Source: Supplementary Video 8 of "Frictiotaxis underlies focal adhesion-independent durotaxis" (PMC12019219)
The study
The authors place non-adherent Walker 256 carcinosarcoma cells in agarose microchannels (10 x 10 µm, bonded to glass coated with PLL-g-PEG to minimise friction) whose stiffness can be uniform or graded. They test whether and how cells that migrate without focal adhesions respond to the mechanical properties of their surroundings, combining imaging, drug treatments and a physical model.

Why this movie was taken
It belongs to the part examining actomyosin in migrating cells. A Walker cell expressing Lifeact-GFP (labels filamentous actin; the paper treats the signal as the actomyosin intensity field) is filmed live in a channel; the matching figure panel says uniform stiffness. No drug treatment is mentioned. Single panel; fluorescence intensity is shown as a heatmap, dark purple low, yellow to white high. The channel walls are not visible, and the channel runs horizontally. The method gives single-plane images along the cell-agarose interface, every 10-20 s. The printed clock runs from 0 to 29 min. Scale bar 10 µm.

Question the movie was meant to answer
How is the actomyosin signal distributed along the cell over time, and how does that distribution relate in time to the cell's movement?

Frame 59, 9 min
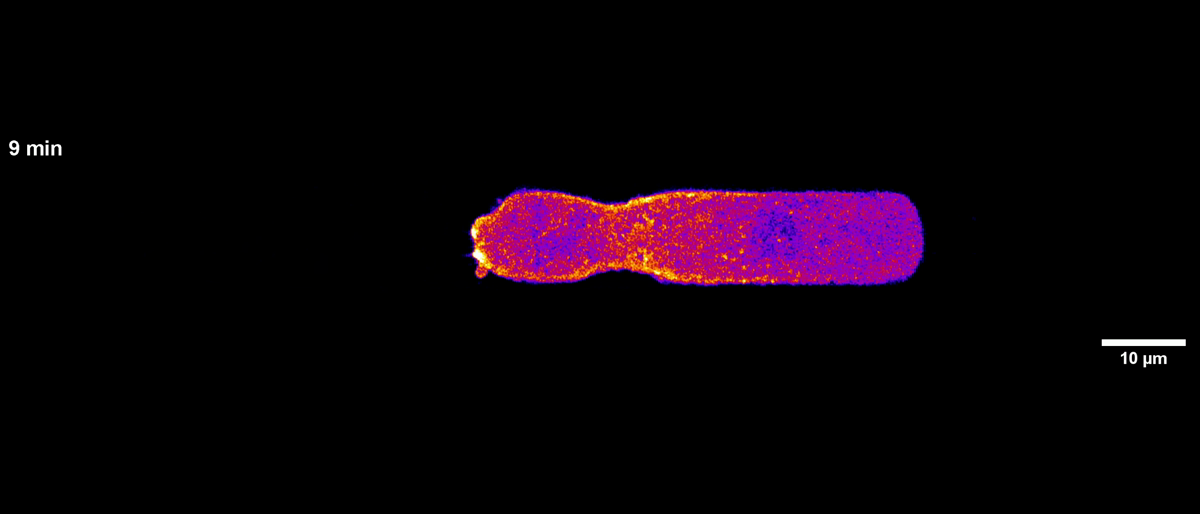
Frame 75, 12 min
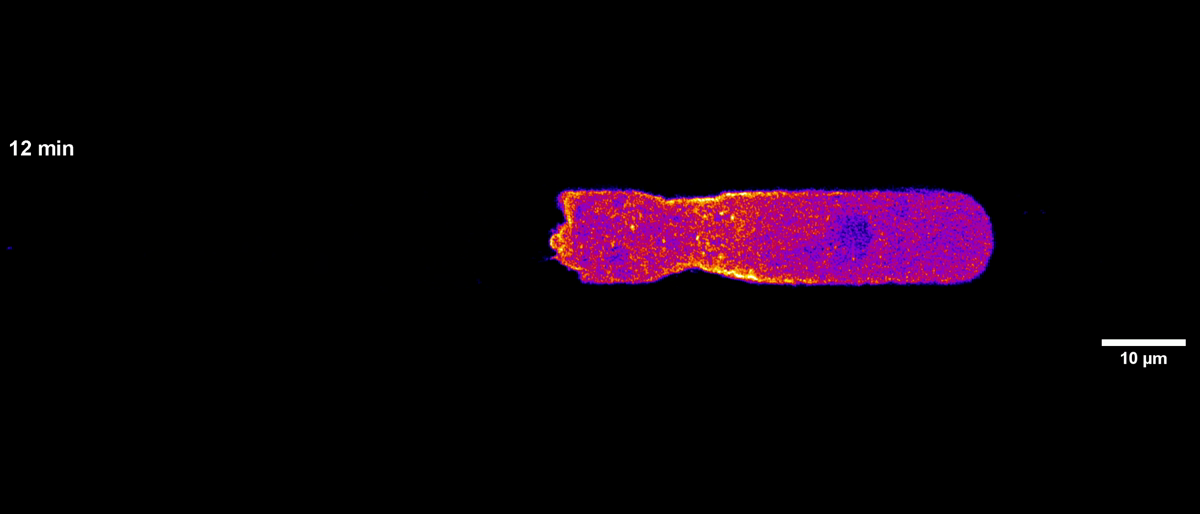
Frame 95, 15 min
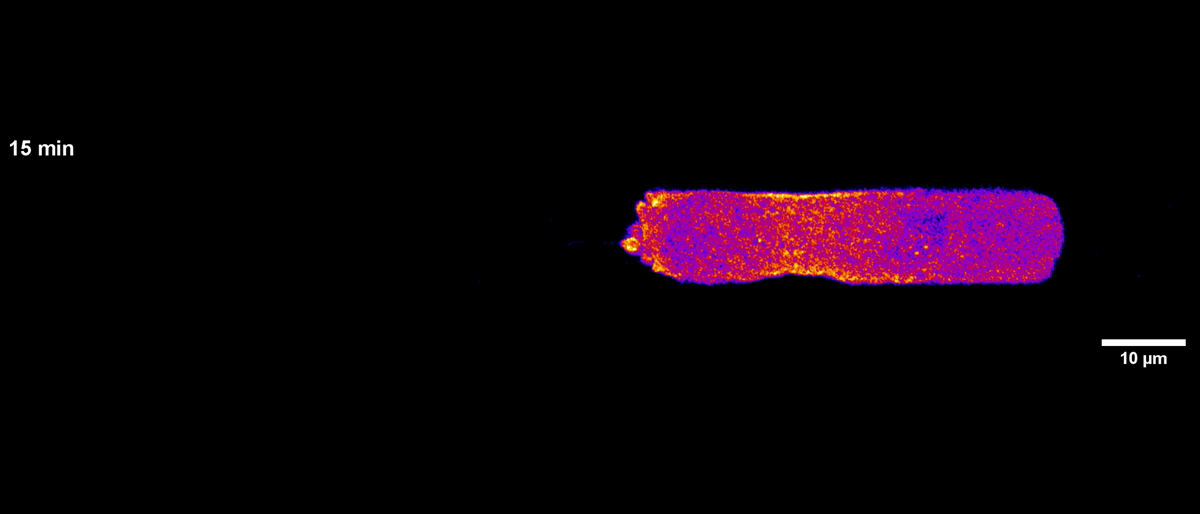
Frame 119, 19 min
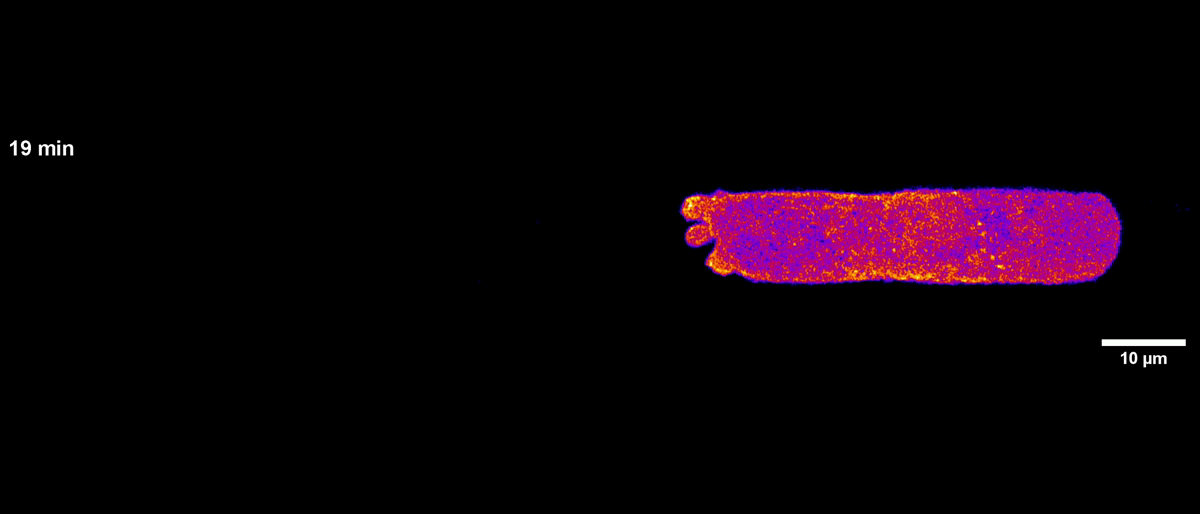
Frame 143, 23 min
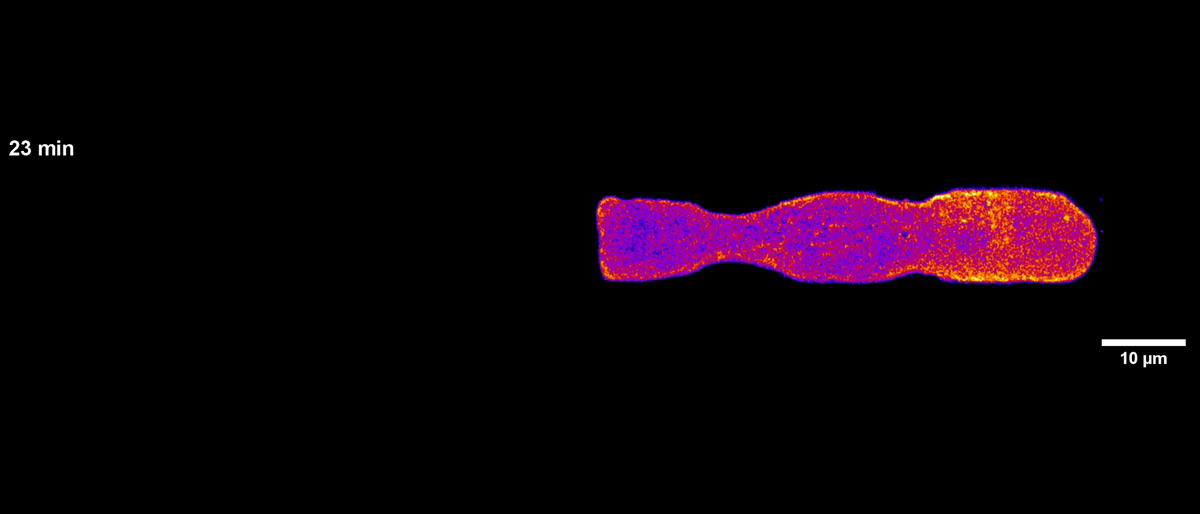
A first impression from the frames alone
The contractile waist keeps its pace while the front slows, and reversal begins as it reaches mid-cell. Seen: my approximate contact-sheet estimates put waist advance near 3 µm/min from about 12 to 20 min, similar to its earlier pace. Front speed falls to a mean near 2 µm/min. The waist therefore gains about 10 µm on the front and lies at the cell's midpoint in frames 123-128, just before the old rear bulges. The waist moves forward in the channel while fine texture ahead of it stays nearly still, so it looks like a travelling pattern and not a fixed piece of cortex. Established: if rearward flow simply carried actomyosin, the band should be held at the rear. Inference: a band that assembles on its forward side could creep toward the front, cancel the polarity at mid-cell and so act as an internal reversal timer. This is more specific than a gradient that merely flattens.

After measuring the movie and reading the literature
Actin waist overtakes the slowing cell before reversal
In the one reversal measured, a narrow actin-rich waist averaged about 3 µm/min while the cell slowed, reached the middle of the cell about when it stopped, and then stayed put in the channel for some three minutes as the cell began moving back; what causes this is untested.

The tests that would show cause (turnover imaging, raw intensities, many reversals) could not be run, so what follows is one event, 1 of 1 Lifeact reversals, and the only other reversal opened does not clearly repeat it.

A Walker cell glides right, slows, stops and runs back. The first reader noticed that the narrow, actin-rich waist behind the nucleus does not slow with the cell. On average this is so. From 12 to 20 min the waist and the actin band each advance 3.05 µm/min while the front averages 2.12 and falls to 1.2. Separate tracking of both edges gives 3.2-3.3. The waist reaches the cell's midpoint at 21 min, when the centroid turns. Two-minute waist speeds are uneven, from 1.8 to 4.5 between 16 and 20 min depending on edge, so only the average is steady. The pace ends at about 20 min: the waist then halts in the channel for about three minutes while the band moves into the new rear.

Is the waist a piece of cortex or a moving pattern? At 20 s spacing, texture 10-15 µm ahead is still in the channel and texture behind is carried with the cell. Until about 15 min the waist does not outrun local material. Later it does: 3.3 against 1.8, then 2.5 against 1.4 µm/min. Longer spacings are weak and partly disagree, texture near the nucleus moves with the cell, and wall-fixed texture could contribute. The travelling-pattern reading therefore holds only late, with moderate confidence.

The mechanism is untested. Where still cortex meets moving cortex, material should pile up, and such a boundary can outrun the material behind it without forward assembly (inference). The cell slowed from the start while the band stayed near -0.25 of the half-length, so mid-cell arrival did not start the slowing. Whether it triggers the final reversal cannot be told.

Other movies help little. A persistent Lifeact cell keeps its neck at a nearly fixed relative position. The Video 6 myosin cell hints at a frontward cortical shift before turning, but the measurement is noisy and its interior maximum does not travel.

The paper plots the actomyosin peak of this same cell and states that it crosses the centre before reversal (Fig. 5k). It calls the reversal mechanism an open challenge, and its authors said PIV was not feasible. New here are the waist's kinematics and the texture split. My peak crosses at 19-20 min rather than 15, so the lead depends on definition.

Verdict: real observation, headline ordering already published, new detail in one cell, timer unproven.

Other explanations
1. Forward assembly at the band's leading side, acting as an internal reversal timer (about 12%). For: after 15 min the waist is not fixed material, and mid-cell coincides with turning. Against: converging flow gives the same motion; assembly was not measured; 1 event; the one other reversal opened does not clearly repeat it; the cell slowed from the start (front 4.8 to 2.9 µm/min by 12-14 min) while the band stayed near -0.25, so mid-cell arrival did not cause the early slowing.

2. Consequence of slowing (about 25%): the cell loses speed for another reason and weakened rearward flow lets the band drift forward. For: slowing precedes the drift. Against: a distinct waist persists and advances instead of only spreading. It overlaps with the preferred account.

3. Fixed channel defect (under 3%). Against: the waist travels about 40 µm through the channel. A defect contributing to the final halt is not excluded.

4. Tracking or display artefact (about 5%). Against: height map, intensity map and both edges agree on the eight-minute average. For: two-minute fits differ between trackers.

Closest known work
Nearest: PMC12019219 (source, opened). Same: same cell; actomyosin peak reaches the centre before reversal. Left as new: waist speed and halt in the channel, and the split between still and carried texture, in 1 cell.

PMC8595366 (opened in passages). HL60 neutrophils in channels, optogenetic reversal. Same: stepwise repolarisation in 1D; slow, weakly polarised cells reverse more easily; myosin redistributes more slowly than the Cdc42 response. Differs: imposed reversal; no travelling waist in the passages read.

PMC12148041 (opened in passages). Drosophila fat body cells. Same: travelling cortical actomyosin waves squeeze and move the cell. Differs: waves travel to the rear in swimming cells.

Abstracts only: PMC7153896 (microlane reversals), PMC9614430 and PMC4328143.

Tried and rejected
Checks failed (missing module); clock grouping in a check cropped the wrong area. Forward top-edge waist tracking lost the dip after 15 min and was replaced by backward tracking, which used an assumed backward step and gives uneven two-minute speeds. Line kymographs were too noisy to read flow by eye, so windowed cross-correlation was used. Zero-shift codec or camera pattern was rejected as a global cause of still texture; wall-fixed texture is not excluded. Nucleus tracking is unreliable after about 20 min. Video 6: automated analyses noisy, stricter one failed. Not possible here: FRAP, photoconversion, raw intensity, many reversals.

